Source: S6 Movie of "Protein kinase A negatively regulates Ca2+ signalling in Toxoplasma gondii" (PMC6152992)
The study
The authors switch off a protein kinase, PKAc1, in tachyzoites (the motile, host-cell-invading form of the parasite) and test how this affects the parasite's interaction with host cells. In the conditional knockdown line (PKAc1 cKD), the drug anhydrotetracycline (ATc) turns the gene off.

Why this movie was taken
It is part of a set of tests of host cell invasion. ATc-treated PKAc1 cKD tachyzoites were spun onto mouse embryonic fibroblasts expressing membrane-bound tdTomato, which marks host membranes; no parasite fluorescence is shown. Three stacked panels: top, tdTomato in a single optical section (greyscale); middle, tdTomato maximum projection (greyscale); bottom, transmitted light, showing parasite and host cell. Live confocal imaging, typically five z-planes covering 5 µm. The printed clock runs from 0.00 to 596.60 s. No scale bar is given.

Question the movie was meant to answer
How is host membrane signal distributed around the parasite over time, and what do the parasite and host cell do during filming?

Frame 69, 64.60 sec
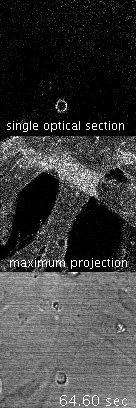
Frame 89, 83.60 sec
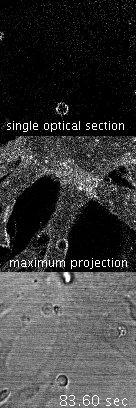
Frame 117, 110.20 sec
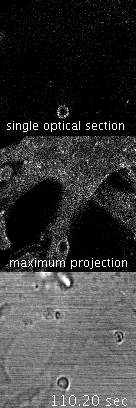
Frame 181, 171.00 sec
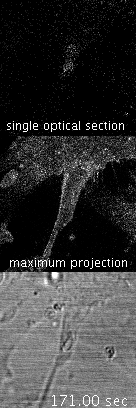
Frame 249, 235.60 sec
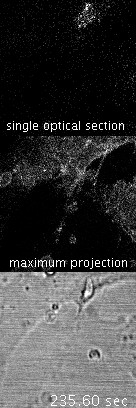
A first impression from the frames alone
The infected host process collapses abruptly about 145 s after the first ring of host membrane. Seen: the process keeps a broad sheet while the parasite lies still inside. From about 164 s it retracts within seconds, becomes refractile in transmitted light, narrows to a tether and breaks into beads, while loose debris nearby stays put. Known from my notes: companion films show collapse after entry by ATc-treated PKAc1 cKD parasites but not after entry by untreated cKD or ATc-treated parental parasites. Inference: the parasite damages the host from inside, perhaps by microneme secretion or PLP1 pores that PKAc1 would normally keep shut off after entry. Spontaneous fibroblast tail retraction is the main alternative.

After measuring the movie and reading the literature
Invaded host cell collapses, as paper already shows
About two and a half minutes after a kinase-depleted Toxoplasma parasite enters a fibroblast, the invaded arm of the cell snaps back within seconds and the parasite leaves, an event the source paper itself labels, times and explains.

What cannot be tested comes first. This is one event in one mouse fibroblast, without dye, calcium reporter or a control movie of the same cell type. The collapse is seen; its cause in this cell is inferred.

Seen. A PKAc1-depleted parasite enters a thin arm of the cell and a ring of host membrane appears at 17 s. The parasite lies still until about 162 s. At 165 s the arm snaps toward the cell body: the vacuole moves about 7, 13 and 10 px in successive 1.9 s frames, and the arm narrows from 20 to 8 px at one level within 6 s. It is a tether by about 180 s and beads by about 220 s. The delay of about 145 s is right.

Two details are wrong. The sheet did not stay broad: half-maximum width at row 95 fell from 36 to 15 px between 51 and 131 s, although blur contributes. And the debris pair above the arm did not stay put: it moved about 15 px with the cell. My first draft repeated that error. Drift is still excluded, because a membrane blob at left and the neighbouring cell at right moved only 1 and 3 px, the other way. What is abrupt is the final release. Debris moving along with the arm favours whole-arm recoil, but a parasite pull cannot be ruled out.

Other movies. Collapse appears in 2 of 2 further films of depleted parasites and 0 of 3 controls, by eye. My automatic measure failed.

Source paper. Fully reported. S3E Fig prints this movie with 'Host Cell Collapse' at 167 s and 'Extracellular' at 178 s. By my dot count of Fig 3D, 22 of 26 entries collapse after PKAc1 loss and 0 of 32 in controls. Removing PLP-1 leaves 3 of 12, and DCCD 1 of 16 (Fig 4E). So PLP-1 accounts for most, not all, of the effect. Parasite calcium stays high after entry in many but not all that egress (Fig 5), and remains abnormal without PLP-1 (Fig 6). Culture images agree (S2 Fig). The reader's inference, damage from inside via PLP-1 that PKAc1 normally holds back, is the authors' own conclusion; whether PKAc1 acts on PLP-1 directly is left open.

Literature. The nearest separate paper I opened, PMC4223073, shows acid-dependent PLP1 wounding of host cells. Nothing beyond fine timing is left as new. Low interest: real, correctly interpreted, already published.

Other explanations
1. Spontaneous fibroblast retraction, or light or handling stress (about 12% for this event). For: the left branch and the arm itself were already withdrawing 40-100 s earlier, and there is no MEF control. Against: 0 of 32 control entries collapse (Fig 3D), and the snap coincides with parasite exit. 2. Damage by another parasite on the same cell (about 8%). For: bright parasites at the upper margin from about 47 s and one at lower left at 26-49 s. Against: nothing links their timing to the snap; not excluded. 3. Reactivated parasite pulls a weakened arm loose (about 20% as a contributor, compatible with the main explanation). For: parasite and arm tip start together. Against: debris riding on the cell, well away from the parasite, moves about 15 px over the same seconds, which favours whole-arm recoil. 4. Stage drift, focus or splice (under 2% for the snap): references away from the cell do not follow. Focus does affect the slow thinning.

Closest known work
Nearest: PMC6152992, the source (passages and Figs 3-6, S2, S3 opened): same event, movie and mechanism. Left as new: only fine timing (prior thinning, beading). PMC4223073 (passages opened): PLP1-dependent, acid-boosted wounding of target cells; same effector, bulk calcein release, no PKA mutant; says PLP1's part in breaking the host plasma membrane is unknown. PMC11321763 (passages opened): cites Jia 2017 and Uboldi 2018 for PKA C1 preventing premature exit; Jia 2017 itself was not found by search and not opened. PMC12549874 (passages opened): transient rhoptry-dependent perforation at the start of invasion; earlier and different. PMC8809380 (abstract only): cAMP via PKAc1 inhibits motility.

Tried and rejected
Debris as a fixed reference: rejected, the pair moves about 15 px with the cell; my first draft relied on a faulty match. Tile correlation of host texture across movies: no separation. Small membrane ring left on the glass: lasting, but about 10 px from the vacuole site, probably a retraction remnant. Thinning as bleaching alone: rejected by half-maximum width, but blur is not excluded. Template tracking after about 169 s: scores under 0.6, not used.

